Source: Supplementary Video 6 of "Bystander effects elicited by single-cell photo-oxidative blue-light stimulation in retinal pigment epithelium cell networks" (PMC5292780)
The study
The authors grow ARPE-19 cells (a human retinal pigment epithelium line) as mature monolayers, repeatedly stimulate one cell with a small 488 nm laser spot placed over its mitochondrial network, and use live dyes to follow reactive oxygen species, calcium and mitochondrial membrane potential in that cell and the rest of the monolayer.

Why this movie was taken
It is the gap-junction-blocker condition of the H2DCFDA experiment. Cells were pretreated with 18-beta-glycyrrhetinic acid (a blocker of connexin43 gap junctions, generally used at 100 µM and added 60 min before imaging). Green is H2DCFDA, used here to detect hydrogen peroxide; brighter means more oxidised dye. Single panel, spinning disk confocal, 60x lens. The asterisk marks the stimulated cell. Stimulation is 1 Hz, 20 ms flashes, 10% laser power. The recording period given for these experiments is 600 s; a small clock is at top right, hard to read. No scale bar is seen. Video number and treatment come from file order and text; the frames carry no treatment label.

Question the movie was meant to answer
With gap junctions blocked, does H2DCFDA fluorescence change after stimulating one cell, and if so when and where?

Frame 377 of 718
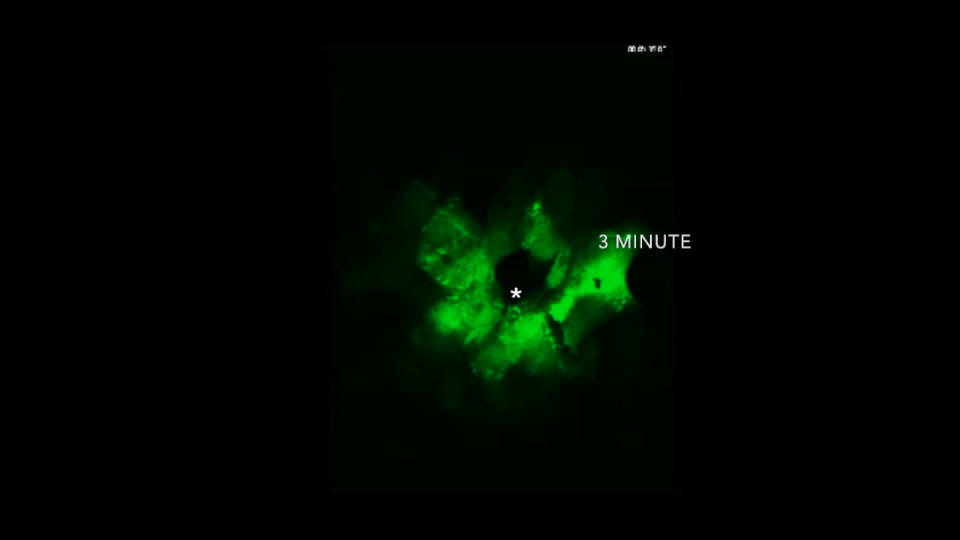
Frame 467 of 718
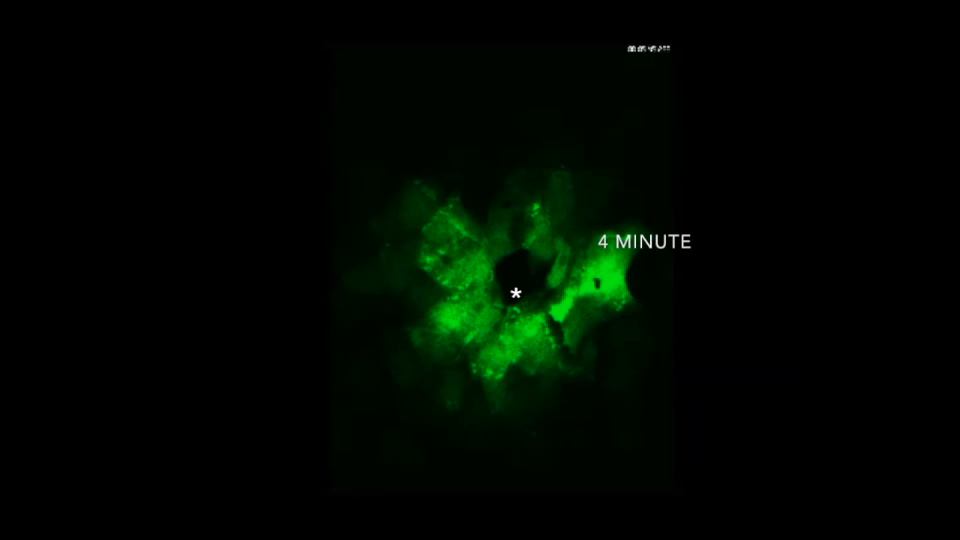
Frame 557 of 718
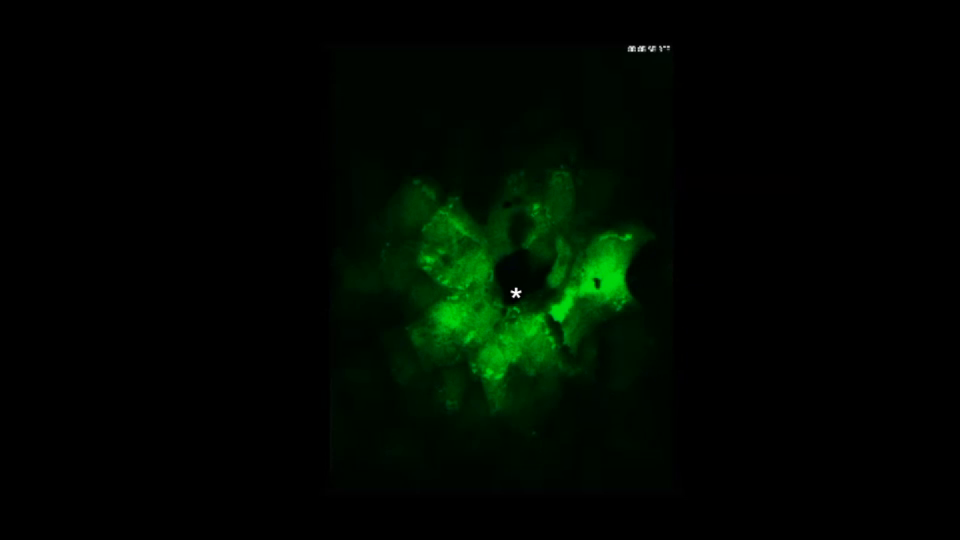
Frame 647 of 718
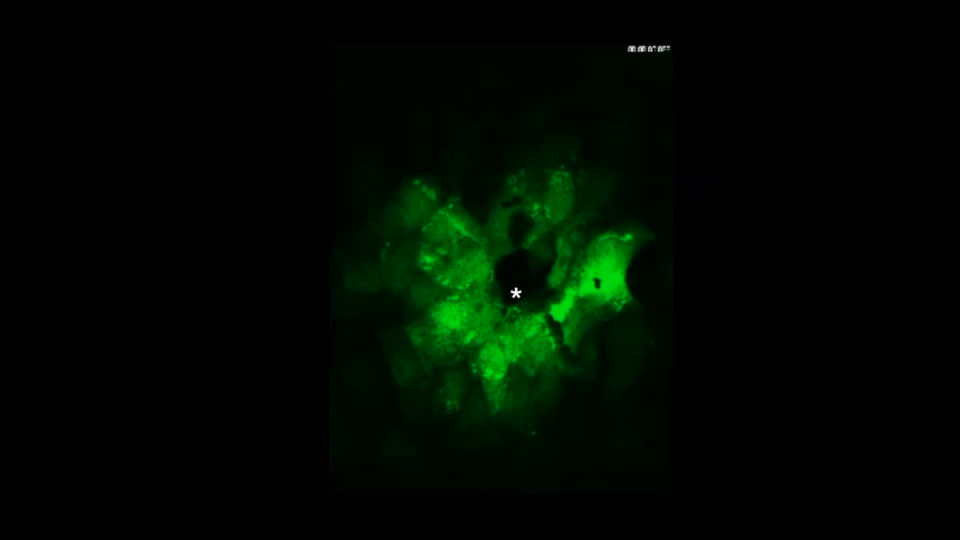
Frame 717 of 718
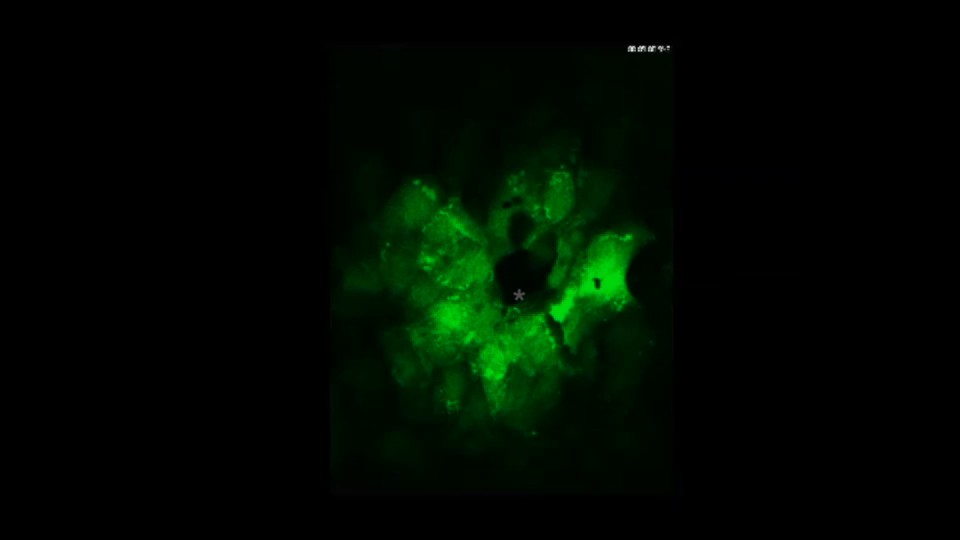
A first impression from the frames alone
A second dark oval develops next to the target, possibly an unstimulated cell following the target's course. The triangular cell above the target brightens until about 348, then dims. A dark oval emerges beside it from roughly 410-451 and is distinct by 553, bounded by a thin bright strand. The earlier signal followed by loss resembles the target's sequence, minutes later and without direct flashes. If real, it would be bystander dye loss or membrane failure with junctions blocked. The oval may instead be a dye-excluding nucleus or a dim cell revealed as its surroundings brighten.

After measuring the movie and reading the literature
An unlit neighbour cell brightens, then dims
After one retinal pigment cell was hit with a blue laser, one touching cell that was never targeted first lit up with an oxidation-sensing dye and then slowly lost about half of that signal, leaving dark patches, in a culture where the channels between cells were meant to be blocked.

What is missing comes first: no membrane-damage dye, nuclear stain or border marker was recorded for these cells. The cause of the dimming is therefore untested; only the intensity change is seen.

The change itself is real. The oval's core rises to 70 grey levels by frames 281-287 and falls to 24. It was a filled shoulder of the bright triangular cell before it became a local minimum at frames 341-381, so it is not a nucleus that was dark throughout. Brightening neighbours sharpen its edge but do not create it. It is one of two emptied patches in one first-row cell, which loses 50% overall. It is not a separate cell.

Only 1 of 4 measured first-row cells here lost half its signal; three others lost 3-23%, one of them near the display ceiling. In the unblocked H2DCFDA movie it is 1 of 2, and in the calcium-type Video 1, 1 of 3 ends below its resting level. That makes 3 of 9 across three movies, and a single cell under blocker.

Several measurements count against a repeat of the target's fate. The target halves in 28 frames and reaches background; the oval takes 196 and stops above it. The triangular cell's texture rises 30% and its left edge sweeps inward, so shape change may contribute. With blocker, no neighbour in Video 8 loses its mitochondrial dye. The modest fall in other first-row cells leaves room for bleaching, though in the unblocked movie the nearer cell loses 5% and the farther one 87%, which speaks against scattered laser light.

The source paper says the H2DCFDA signal kept rising. Its Figure 2b shows 5 of 6 visible primary traces falling after a peak near 220-250 s with blocker, two of them by about half of their rise. My trace matches. The Video 6 snapshot shows the oval. So the curve is in print; the emptied patches are not discussed in the passages read.

The simplest account is that a strongly oxidised neighbour loses DCF faster than it forms it. DCF is known to leave cells: hepatocytes lose about half by 20 minutes and show a peak then decline. Early bystander membrane damage is also known, within 15 minutes in melanoma cells around one lit cell. What remains new is small: where in the cell the signal empties, in one cell under blocker. Early membrane failure there is possible, at about 14%, and needs a membrane dye. Blocked cultures had far less death at 20 h in Figure 5, which argues against widespread injury.

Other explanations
1. Retraction, rounding, or moving out of the confocal slice (about 0.22). FOR: left edge sweeps rightward (x about 520 to 532), a strand remains, texture in this cell rises 30%, neighbours brighten around it. AGAINST: the remaining part dims instead of concentrating (110 to 60) and a right-hand patch also dims. A z-stack or border marker is needed and missing; may coexist with dye loss.
2. Photobleaching by imaging or scattered laser (about 0.12). FOR: DCF bleaches easily (established knowledge); the left and bottom cells also fall 16-23%. AGAINST: the bottom cell, nearer the asterisk, falls only 23%; in Video 5 the nearer cell loses 5% and the farther one 87%. Uniform bleaching masked by unequal dye production cannot be excluded; no unstimulated H2DCFDA control.
3. Dye-excluding nucleus (about 0.03). AGAINST: region was filled first. Nuclear stain missing.
4. Dim cell revealed by brighter surroundings (about 0.02 as sole cause). Rejected by the raw fall, but it contributes to the rim.
5. Display rescaling or global focus drift (about 0.01). AGAINST: checks.

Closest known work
Nearest: PMC5292780 (source, opened): already plots rise then fall of H2DCFDA in primary cells with and without blocker. Left as new: the spatial form (two emptied patches in one first-row cell) and the reading as dye loss.
PMC6829494 (opened, passages): one lit melanoma cell; membrane integrity impaired within 15 min in surrounding bystander cells. Same: fast bystander damage. Differs: photosensitiser, tumour cells, a direct membrane assay.
PMC8147027 (opened, passages): about 50% of DCF lost from hepatocytes by 20 min; signal peaks and declines after an oxidative burst, attributed to efflux. Same: rise then fall without rupture. Differs: liver cells, no bystander.
PMC3402439 (opened, passages): local oxidative insult in endothelium, bystander hydrogen peroxide and death over hours.
PMC5680572 (opened, passages): authors' commentary; long-lasting ROS, slow bystander death, no early dye loss in passages read.

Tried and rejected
- Contrast illusion: rejected, raw fall 71-78%.
- Nucleus dark from the start: rejected, region filled first.
- Global gain or focus change: rejected, 82.9% of responding pixels stay within 90% of peak.
- Scattered-laser bleaching as sole cause: disfavoured, loss does not follow distance from the asterisk.
- A separate second cell: rejected as far as seen; the oval is the flank of the triangular cell.
- Exact copy of the target's course: rejected, 7-fold slower and incomplete.
- Loss of mitochondrial dye in neighbours under blocker: looked for, not found. This counts against general injury.
- Literature search for light-driven DCF artefacts and RPE laser dye loss: nothing closer.
- Not done: unstimulated control (Video 3), Video 7 measurement, spindle-cell measurement, per-cell segmentation.

